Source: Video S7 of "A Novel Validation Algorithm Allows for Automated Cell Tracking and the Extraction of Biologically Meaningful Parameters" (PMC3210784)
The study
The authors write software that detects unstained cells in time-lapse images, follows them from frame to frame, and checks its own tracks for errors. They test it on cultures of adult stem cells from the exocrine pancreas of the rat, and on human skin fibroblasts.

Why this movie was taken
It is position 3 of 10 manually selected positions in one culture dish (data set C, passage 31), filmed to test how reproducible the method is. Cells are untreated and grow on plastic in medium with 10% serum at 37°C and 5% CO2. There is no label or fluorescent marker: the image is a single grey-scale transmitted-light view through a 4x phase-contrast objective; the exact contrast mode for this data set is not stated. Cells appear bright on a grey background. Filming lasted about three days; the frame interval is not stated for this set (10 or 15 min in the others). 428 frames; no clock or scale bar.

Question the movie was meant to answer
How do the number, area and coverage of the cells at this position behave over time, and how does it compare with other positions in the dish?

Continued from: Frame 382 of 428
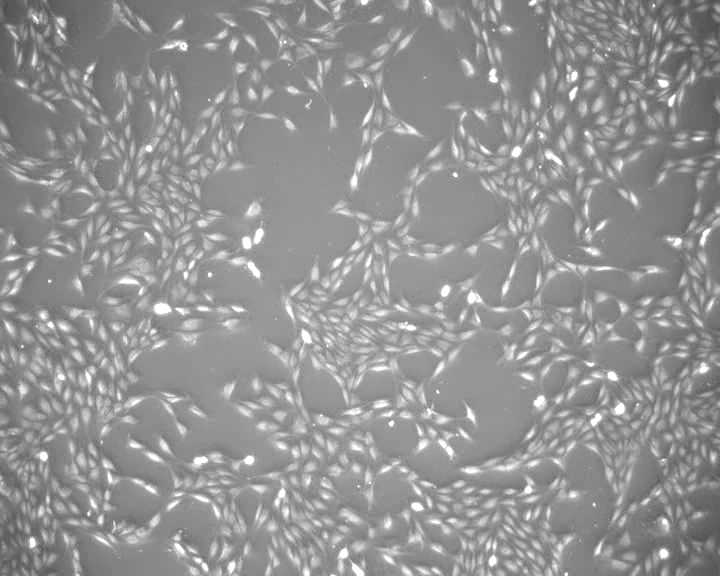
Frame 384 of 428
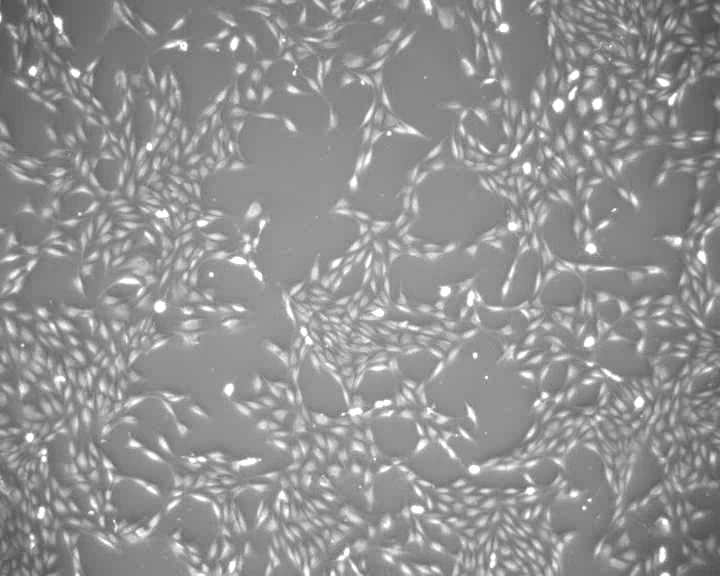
Many cells enter and leave mitosis within only about 20 minutes, if filming was even. The two round cells at the free right tip of the left group give way to smaller, tapered bodies, so they were probably finishing division. The large cell at that group's lower border tightens from an oval into a ball, which fits continued mitotic rounding. At lower right, a round cell stretches into a slender pair along one axis, and two nearby balls break into smaller bodies, probably respreading daughters.

New balls meanwhile appear in the upper-right group, upper-left chain and elsewhere, so entries are dispersed as well as clustered. A short spindle right of centre rounds almost fully in one frame, showing how quickly adhesion and cell shape can change, while most interphase neighbours barely move.

Two small bodies cross bare plastic without spreading, consistent with drifting debris or dead cells. The small round body that remains beside the left group is still inert.

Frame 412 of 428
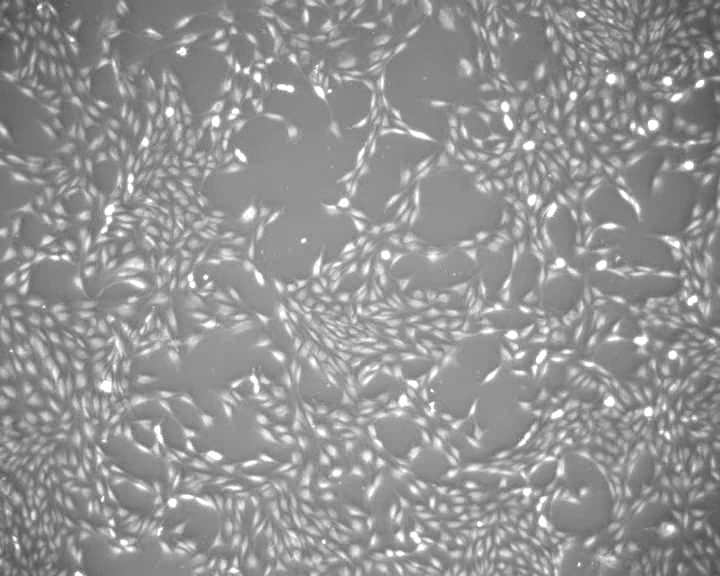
Division continues in short local bouts, bringing the population to roughly 1,440 to 1,500 cells and cell-like bodies over nearly 5 hours, if filming was even. In the upper-right group, the large round cells give way within about 50 minutes to several paired bodies that mostly flatten by about an hour and a half, as expected for mitotic exit. New balls then appear there, so dense packing has not stopped its cycle.

Cells on the forked bridge near the top divide in sequence: those on its lower arm round and split into slim pairs first, then several at its junction round together into a conspicuous cluster and, within about 40 minutes, become more numerous small, slender cells. The bridge persists throughout, probably held by neighbours and retained attachments. Large cells at the left group's lower border also round, then give way to smaller, flatter bodies.

New and elongating cells narrow several bare gaps, and one is nearly encircled at lower right, so coverage still rises mainly from group edges inward. A cluster of small fragments persisting beside the lower-centre gap may be a dead cell, but its origin is unclear. Any such loss remains small beside division.

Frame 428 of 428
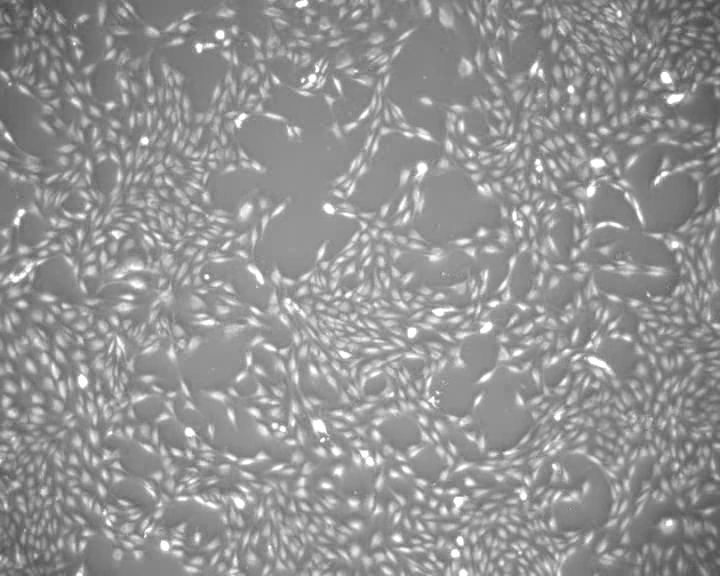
Division continues to the end of filming: roughly 1,550 to 1,650 cells and cell-like bodies now occupy the field. From about 75, that means about 4.4 doublings, or one every 16 hours on average if filming was even. Number has not levelled off, but net growth seems to slow, to a doubling of about 20 hours over the last 10 hours against about 14 hours mid-movie. Crowding could lengthen some cycles, although cells missed in the packed sheet would look the same. Cells are smaller and more tightly packed, so coverage, now about two thirds to three quarters, grows less than number.

In the gap at right, an isolated spindle rounds, splits along its axis within about 20 minutes, and its daughters stretch into an end-to-end arch. The rounded cells beside the horizontal strand become slender members of it, so division extends cell chains into bare plastic. Elongating cells also partition the lower-centre gap, but the large upper-centre gap persists.

The cluster near the upper bridge becomes a knot of small bright bodies lasting over an hour, so blebbing death is possible there. One position alone cannot show reproducibility across the dish.

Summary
The cells at this position cycle, divide and stay near their kin, so a sparse culture becomes a nearly continuous sheet. Times assume about three days of even filming. At the start about 75 separate spindles grip mostly bare plastic. By about 25 h (frame 147) divisions have built patchy groups of some 200 cells. By 42 h (frame 252) chains link groups totalling some 450 to 480 cells, and by 62 h (frame 367) packed, locally aligned sheets of about 1,150 enclose the remaining bare plastic.

Each division follows a similar course: a cell draws in its processes, rounds, pinches and respreads within about an hour or two, as expected when mitotic cells weaken their adhesions and then rebuild them. Cells followed from birth to division took about 10 to 15 h, but one tailed spindle waited at least 41 h. Daughters mostly settle nearby, so infilling outpaces dispersal. A few bodies drift or stay inert, probably dead, but any loss is small beside division. Rounding continues in dense patches to the end, so contact has not visibly stopped the cycle.

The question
The movie answers this. Number rises about twentyfold, to roughly 1,600, or about 4.4 doublings at 16 h each. Growth is slower at first (about 20 h per doubling), fastest between about 32 and 53 h (about 14 h) and probably slower again in the last 10 h (about 20 h), without a plateau; undercounting in the packed sheet could explain part of that. Coverage climbs from about 5 to 7% to about two thirds or three quarters, so it grows less than number. Area per cell rises slightly to about 18 h (frame 106), then falls by roughly a third or more as cells pack. Two other positions of the dish, counted the same way, rose 17-fold (position 2) and 16-fold (position 6) against 18-fold here, with similar final coverage (74 and 78% against 78%) and similar late slowing. The position thus behaves like these two; the other seven were not measured.

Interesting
1. Neighbours often round together, as in the bottom-centre group before frame 295 and the upper-right group before frame 320. Ancestry is a likely cause: at the right edge one isolated family goes from four to eight cells within an hour and a half (frames 238 to 246), and two traced sister pairs divide within about half an hour of each other. In human cancer and mouse embryonic stem cells, cycle times correlate as far as second cousins (PMC7018508). Local signals could still contribute to the larger bouts. Compare division times of tracked sisters, cousins and unrelated neighbours, ideally with a FUCCI cell-cycle reporter.

2. Bare gaps persist with smooth, curved rims of aligned cells (frames 367 and 428) rather than being invaded by scattered cells. Tension along linked cells or strong mutual adhesion could hold these arcs. The shape is clear; the mechanism is a guess. Cut a rim by laser, inhibit myosin II, or disrupt cadherins.

3. Some cells cycle slowly or grow large, yet still divide. The tailed spindle's two daughters divided together after about 13 h (frame 330), so its delay was not passed on. Two large, flat cells rounded around frame 295 and divided, at least one leaving a broad daughter. They could be polyploid, late in a long cycle or partly differentiated. Track them and measure DNA content, senescence and lineage markers.

